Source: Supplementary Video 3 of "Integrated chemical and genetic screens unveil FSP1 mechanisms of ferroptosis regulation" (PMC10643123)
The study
The authors use mutagenesis and small-molecule screens in cultured cells to study how FSP1 works and how compounds act on it. FSP1 and GPX4 are two separate enzymes already known to limit lipid peroxidation in cell membranes.

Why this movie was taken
It is one of a set in which cells carrying FSP1 from different species are filmed with the test compound viFSP1, with or without the lipid-peroxidation blocker liproxstatin-1. Here the cells are Pfa1 mouse embryonic fibroblasts lacking Gpx4 and stably expressing wild-type mouse FSP1. They receive 10 µM viFSP1 and no liproxstatin-1; by the methods, the compound is added just after the first image. Imaging is on a Nanolive 3D Cell Explorer, a label-free microscope whose grey levels reflect refractive index; no fluorescent marker is mentioned. Single greyscale panel, one image every 5 min, 37 °C and 5% CO2. The printed clock (read as h:min) runs from 00:00 to 06:30. A scale bar is drawn but its length is not stated.

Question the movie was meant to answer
Does the appearance of these cells change during exposure to viFSP1, and if so, how and when?

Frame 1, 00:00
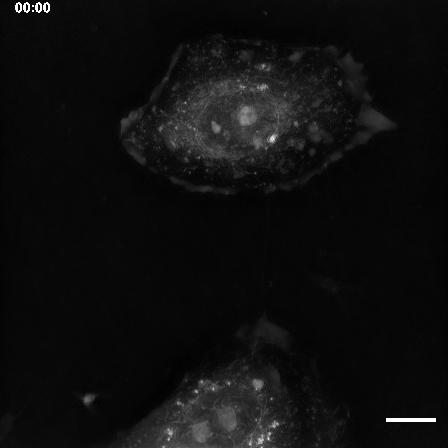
These fibroblasts lack Gpx4, the enzyme that normally reduces phospholipid hydroperoxides to harmless alcohols, so they probably depend on the introduced mouse FSP1 to keep membrane lipid peroxidation in check. From other work, FSP1 uses NAD(P)H to regenerate reduced ubiquinone and vitamin K, which trap lipid radicals before they propagate through polyunsaturated phospholipids. If viFSP1 blocks mouse FSP1, and with no liproxstatin-1 to take its place, peroxidation could run unchecked and end in ferroptosis, with loss of the plasma membrane barrier. This label-free view cannot show peroxidation itself, only its structural consequences.

This image precedes compound addition, so it is the baseline, and the cells look intact. The fully visible cell is flat and spread, anchored by thin edges and a pointed protrusion. Its oval nucleus has a clear boundary and two dense nucleoli, surrounded by granular cytoplasm that probably holds mitochondria and endoplasmic reticulum. The brightest, high-index granules are probably lipid droplets, perhaps with some lysosomes; they cluster more heavily around the nucleus of the partly visible neighbour, which also shows two nucleoli. Neither cell shows swelling, rounding or membrane ballooning, as expected if FSP1 is still protecting them.

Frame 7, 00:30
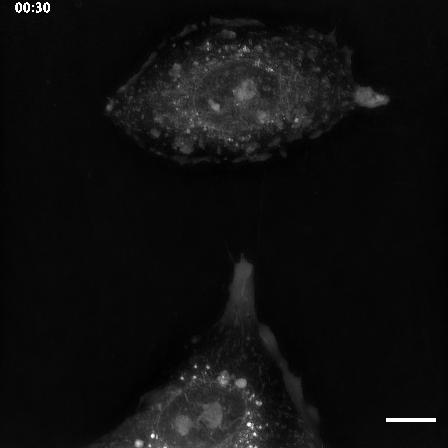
Both fibroblasts remain alive and motile through the first half hour, with no sign yet of ferroptotic membrane failure. Their margins become ragged and partly draw back by 00:05, then ruffles and thin edges re-form over the next 5 to 10 minutes. Such a brief, reversible contraction just after dosing probably reflects the disturbance of adding medium, though a direct effect of the compound cannot be excluded.

The neighbour then ruffles and, from 00:15, builds a stout, streaked protrusion tipped with fine spikes toward the other cell. This probably reflects actin polymerisation and bundling, which need ATP and an intact membrane. The upper cell's pointed process condenses into a dense knob by 00:30; its high index suggests local retraction or ruffling rather than a water-filled bleb.

Nuclear outlines and nucleoli persist. If FSP1 is already inhibited, remaining antioxidants such as vitamin E or reduced ubiquinone could be delaying damage; inhibition itself is not visible here.

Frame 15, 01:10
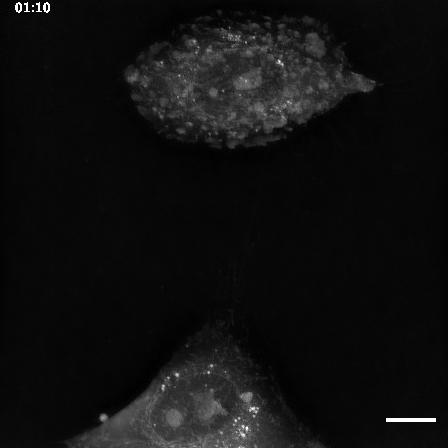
Both fibroblasts are now losing spread area, but their contents still look retained, so this is changed adhesion and cortical behaviour rather than membrane rupture. The lower cell's side ruffle fades by 00:35, re-forms briefly at 00:40, then disappears. Its protrusion thins to a point by 01:00 and collapses toward the nucleus by 01:05. Faint threads remain along its former path, probably retraction fibres still held at old adhesions while actomyosin tension pulls the body back.

The upper cell draws in its end opposite the pointed process, losing about 8% of its area. Rounded lumps, a few of them already there before dosing, crowd closer together on its surface and margin and partly obscure the nuclear outline. These are probably small cortical blebs or dorsal ruffles; their fairly high index argues against the dilute, water-filled ballooning expected in late ferroptosis. Its dense knob has respread into a tapered process, favouring reversible ruffling there.

Nucleoli persist in both cells. The lumpiness may be an early sign of membrane or cortex stress after FSP1 inhibition, but because it partly predates the compound, ordinary motility explains these changes at least as well.

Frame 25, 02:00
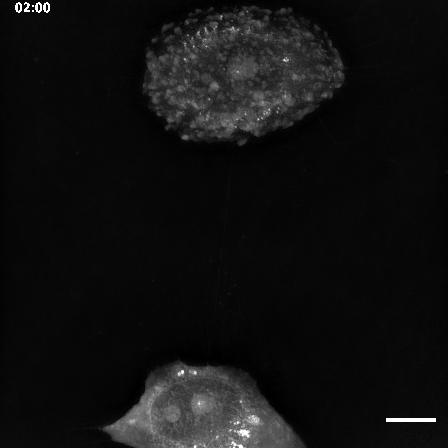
Both fibroblasts are now detaching and contracting, but neither has lysed. The upper cell shortens along its long axis as its pointed process shrinks to a nub by 01:45 and is gone by 02:00, leaving a compact oval. Rounded lumps now cover nearly its whole surface and are rearranged from image to image, which favours many small blebs over the dorsal ruffles I also considered. They probably form where cortical actin weakens or releases the membrane under internal pressure. Early peroxidation-driven membrane stress could cause this, but so could the rounding itself. Its nuclear border and larger nucleolus grow indistinct, perhaps only because the lumps overlie them.

The lower cell stays smooth. It finishes withdrawing its apex by about 01:35, then its side corner pulls in after 01:50. Its body brightens as it contracts, consistent with thicker, retained cytoplasm rather than dilution by water, and its nucleus stays sharp. The two cells are thus out of step, perhaps reflecting different FSP1 levels or antioxidant reserves.

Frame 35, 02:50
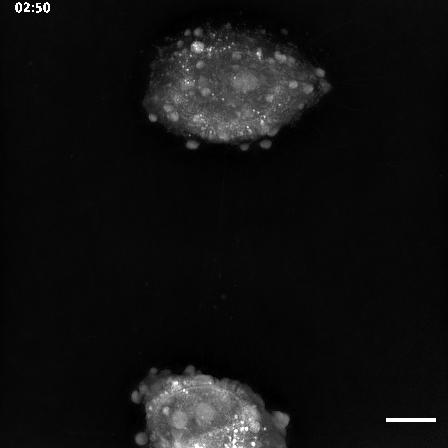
Both fibroblasts are now blebbing, and both still hold their contents. The lower cell pulls in its side corner by 02:10, raises a first bleb there at 02:15 and carries round blebs around its visible margin from 02:30. It thus repeats the upper cell's sequence of retraction then blebbing, over an hour later. That makes a shared response to their treatment more likely than chance motility, though this movie has no untreated control. One large bleb swells at the same corner by 02:45 and is gone by 02:50, so its cortex can already recover a big bleb within minutes.

The upper cell contracts again from about 02:25, losing roughly a fifth of its area by 02:50 while its body brightens, as expected if the same contents are gathered into a thicker cell. Its crowded small lumps give way to fewer, larger, discrete spheres by 02:40, and much of the surface is smoother by 02:50. Small blebs have probably retracted or merged while a few enlarged where the cortex is weakest; 5-minute sampling cannot separate these. Its larger nucleolus is clear again, supporting the view that lumps had merely obscured it.

The blebs have an index at least that of cytoplasm, so they are probably cytoplasm-filled. Ferroptotic ballooning and rupture have therefore not yet occurred.

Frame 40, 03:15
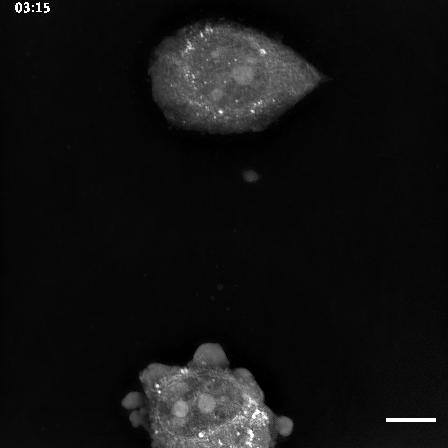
The two fibroblasts now diverge: the upper cell stops blebbing while the lower one blebs more forcefully. The upper cell carries fewer blebs by 03:00, chiefly one larger bleb at its tip, and is smooth by 03:05. It stays smooth, with a pointed end, a clear nuclear outline and distinct nucleoli. Its area still falls by about 13% and its body brightens slightly, so it is contracting, which argues against swelling having taken up slack membrane. Most likely its cortex has re-formed under the blebs and pulled them in, or its contraction is now slow and even enough not to push the membrane off. I see no evidence of lysis. The larger spheres noted at 02:50 were therefore part of blebbing winding down, not a step straight into ballooning.

The lower cell's blebs change from image to image, and by 03:15 a broad dome rises from its margin. The dome's cytoplasm-like index suggests wider membrane–cortex detachment filled by cytoplasm, still short of dilute ballooning. Its nucleoli remain sharp.

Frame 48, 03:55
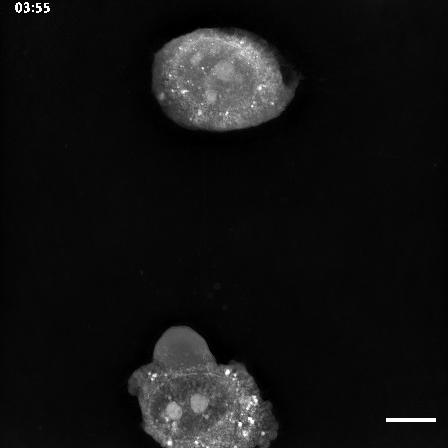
The lower fibroblast is still blebbing actively, while the smooth upper one keeps contracting and gives up its last pointed attachment; neither has lysed. The lower cell's dome of 03:15 is gone by 03:20, and smaller blebs then come and go. Such rapid recovery suggests that cortex re-forms under the membrane and actomyosin pulls it back, so some ATP probably remains. A much larger dome then appears between 03:50 and 03:55. It is smooth and lacks bright granules, probably because cytosol flowed in while organelles stayed behind. Its index remains near that of cytoplasm, so it is not clearly water-filled, although its size may mark a weakening cortex. The nucleoplasm varies from image to image as blebs and granules pass over it, without a lasting fall that would indicate dilution.

The upper cell keeps its point until 03:45, then rounds by 03:50, leaving a thin remnant at the old tip. Residual tension with failing adhesion could explain this. Its area falls by about 16% across this period while its body brightens by well over a third, as expected if the same contents gather into a thicker cell; this is the opposite of dilution. Its nucleoli persist, but the nuclear border is fainter and the granules are more scattered.

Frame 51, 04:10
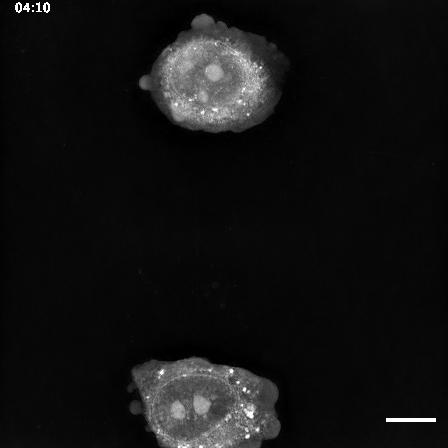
The upper fibroblast starts blebbing again after about an hour of smoothness, so its earlier quiet was a pause. It is still smooth at 04:00, slightly uneven at 04:05, and by 04:10 bears several round blebs. Renewed blebbing needs internal pressure, usually from actomyosin, so the cell probably still has ATP to contract.

Meanwhile its granular organelles draw in around the nucleus, progressively from 04:00, leaving a paler, granule-free periphery. The membrane has probably separated from the cortex over a wide front, letting cytosol fill the gap while organelles stay behind; collapse of the cytoskeleton that spreads organelles could look similar. The nuclear outline and large nucleolus are clearer.

The lower cell retracts its huge dome by 04:00, so that dome was not terminal. New blebs then form along its side, and a broad, organelle-poor margin appears at 04:05, becoming more granular by 04:10. Its nuclear border and nucleoli stay sharp, and neither nucleoplasm nor cytoplasm shows a lasting loss of index. Neither cell has lysed.

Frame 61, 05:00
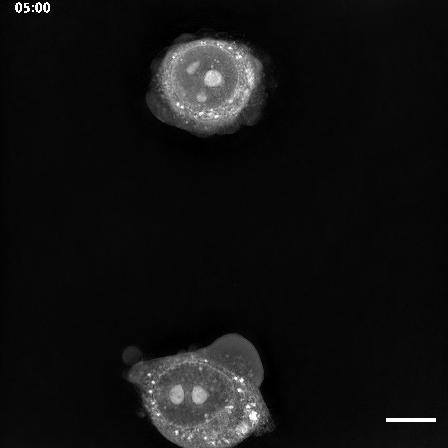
Both fibroblasts keep blebbing without lysing, and the upper one rounds into a compact ball. Its granules spread back toward the margin by 04:20 to 04:25, so the organelle-free rim of 04:10 was reversible, which favours temporary membrane–cortex separation over collapse of the cytoskeleton. Blebs then come and go, and by 05:00 the organelles are again packed tightly around a now rounder nucleus, with wide, organelle-poor blebs outside. These blebs look fainter than those at 04:10, perhaps from early dilution of their cytosol, though thin or out-of-focus blebs on a taller, rounded cell would also look faint. The sharp nucleoli and bright perinuclear cytoplasm argue against general loss of contents.

The lower cell recovers its side blebs by 04:20, throws up a smooth dome at 04:30 that is gone by 04:35, and is fairly smooth at 04:45. It then raises another huge dome between 04:50 and 05:00, while a separate round bleb appears at its corner from 04:55. The dome's nearly granule-free interior is dimmer than the cell body, consistent with cytosol entering without most organelles. Repeated doming suggests a weakened cortex that has so far been able to repair itself.

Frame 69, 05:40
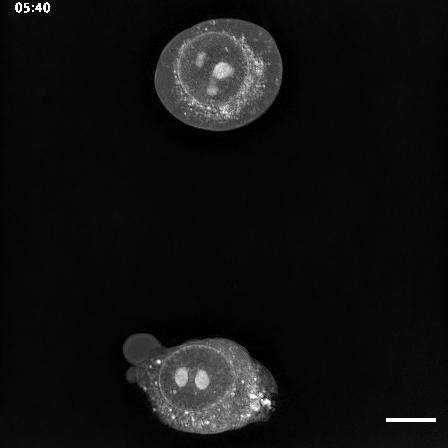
The upper fibroblast now swells into a single smooth balloon, the first strong sign in this movie of ferroptotic osmotic failure. It is at its most compact at 05:15, when its small blebs have largely subsided; one broad bulge rises by 05:20, and by 05:25 an organelle-poor zone surrounds most of the cell and then widens. By 05:40 its area has grown by about a quarter. Cytoplasm and nucleoplasm both dim and the nucleus enlarges slightly, so water is probably entering and diluting the contents, beyond the cytosol redistribution of 04:10. In other ferroptotic cells, cation channels or small pores open and water follows [PMC10987646; PMC8167089]; the smooth contour suggests the cortex no longer shapes the membrane. The sharp edge, with contents still denser than the medium, argues against rupture.

The lower cell again withdraws its huge dome, almost completely by 05:05, so its cortex still contracts. However, a dim, organelle-free spherical bleb at its corner nearly doubles in radius between 05:00 and 05:30 and persists, suggesting local failure of retraction. Its index rises as it grows, so cytosol was probably still entering from the body, unless it first lay out of focus. Its bright cytoplasm shows the cell still lags behind its neighbour.

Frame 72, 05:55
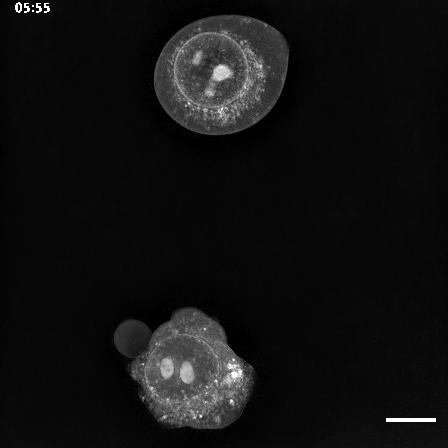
The upper fibroblast keeps swelling rather than recovering, which supports osmotic failure over another reversible dome. A fuzzy bulge appears on one side at 05:45, and by 05:55 it has merged into a larger, mostly smooth outline, about 12% larger in area than at 05:40. Cytoplasm and nucleoplasm dim further and the nuclear envelope stands out around a rounder, slightly larger nucleus, consistent with water diluting both compartments. From about 05:50 the nucleoplasm also turns mottled, so chromatin is starting to clump while the nucleus is at its largest; changed ions could cause this. Its organelles stay packed around the nucleus. The plasma membrane still has a sharp edge and holds contents denser than the medium, so gross rupture has not occurred, though small ions may already leak.

The lower fibroblast still contracts. It changes little until 05:50, then draws in its tapered end, carrying the bright granule cluster inward as broad lobes rise over the nucleus by 05:55. Contraction probably drives cytoplasm into these lobes, which hold granules, unlike the earlier clear domes. Its corner bleb becomes rounder with a narrower junction to the body, suggesting partial isolation. The bleb's index above the medium falls by over a third between 05:50 and 05:55, more than its slight growth would explain by dilution, so it may already be leaking.

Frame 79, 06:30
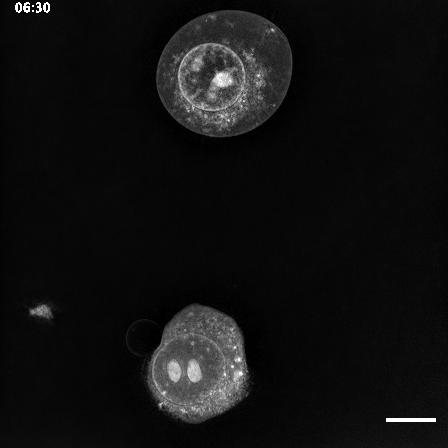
The lower fibroblast's corner bleb finishes losing its contents by 06:00, leaving a thin shell of nearly unchanged size whose interior matches the medium. Its membrane probably became leaky to proteins. Because the cell body stays bright, the bleb had probably sealed off first, as its narrowing junction suggested. The body keeps contracting: its basal lobes withdraw by 06:00, its side bulge is gone by 06:30, and the upper lobes merge into one granule-filled dome.

The upper fibroblast is nearly at its maximum volume, with only about 3% more area after 06:00. Its nucleus now shrinks steadily, losing about a quarter of its area from 05:55 to 06:30 and reversing its earlier enlargement, while the chromatin clumping already begun at 05:50 coarsens and the nuclear border brightens. Disturbed ions and falling ATP could condense chromatin this way; because clumping came before shrinkage, condensation may be drawing the nucleus in. Its granules loosen, but the cytoplasm remains denser than the medium.

By the movie's end, one cell has ballooned without emptying and the other is still contractile. This fits asynchronous ferroptosis, though only the liproxstatin-1 and untreated comparisons could establish it.

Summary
Without Gpx4, these fibroblasts probably rely on introduced mouse FSP1 to regenerate radical-trapping quinols that protect membrane phospholipids. If viFSP1 blocks it, unchecked peroxidation could make membranes leaky to ions, drawing in water. The movie shows only the structural outcome.

Both cells began flat and attached (00:00). They ruffled and remained motile until about 00:30, then retracted, probably by actomyosin tension. The upper cell was covered in small blebs by 02:00; the lower began blebbing at 02:15. The upper cell was smooth from 03:05 to 04:00 while still contracting, then blebbed again and rounded by 05:00. The lower cell raised large, granule-poor domes at 03:55, 04:30 and 05:00 and withdrew them all, so its cortex was still contractile. From 05:20 the upper cell swelled into a smooth balloon with dimmed cytoplasm, consistent with water entry. Its chromatin began to clump at about 05:50 and its nucleus shrank after 05:55, without its cytoplasm emptying. The lower cell stayed bright and contracted, although one side bleb had lost its contents by 06:00.

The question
Yes, appearance changes markedly, and the movie shows this clearly for two cells. Attachments are lost from about 00:35. The upper cell's spread area falls by only about a sixth by 02:00, then mostly between 02:25 and 04:05, when less than half remains (00:00 versus 04:05). Both cells bleb and dome reversibly (02:00, 03:55, 05:00). Only the upper cell goes on to sustained ballooning, its area growing by half from 05:15 to 06:30. The lower cell contracts but has not ballooned by the end, and neither cell body visibly empties.

The cause is answered only partly. This movie measures neither lipid peroxidation nor FSP1 activity. In the companion movie of mouse FSP1 cells given viFSP1 with liproxstatin-1, the main cell stays spread and motile to 06:30 without ballooning, which supports peroxidation as the cause; but a neighbour at the edge of view rounds late, few cells are seen, and there is no untreated control. Retraction and blebbing alone are not specific to ferroptosis; some surface lumps were present before dosing.

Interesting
1. Blebbing and doming are reversible for hours before ballooning, with an hour's pause in the upper cell. Cortical repair may delay failure, or blebbing may be an independent stress response. In the companion movie with human FSP1, cells round and balloon without conspicuous blebbing in the images sampled, so blebbing is probably not a required step. Test: image F-actin, myosin activity and a lipid-peroxidation probe together, and inhibit ROCK to see whether ballooning shifts.

2. The swollen upper cell's chromatin clumps from about 05:50, while its nucleus is largest, and the nucleus then shrinks by about a quarter. Altered ions or falling ATP could condense chromatin. I am confident of the change and its order but not its cause. Ballooned human-FSP1 cells also show a dimmed, grainy nucleoplasm with a bright border, so it may be general; shrinkage I can measure in this cell only. Test: use histone-GFP with calcium and ATP sensors, and vary external ions or add an osmoprotectant.

3. The lower cell's corner bleb dims sharply by 05:55 and is empty by 06:00 while the body stays bright. A damaged, sealed-off bleb may protect the cell; in other ferroptotic cells ESCRT-III membrane repair delays death [PMC8167089]. The emptying is clear; sealing is moderately likely, protection speculative. Test: photobleach cytosolic GFP to test bleb–body continuity, add an impermeant dye, and block ESCRT-III.

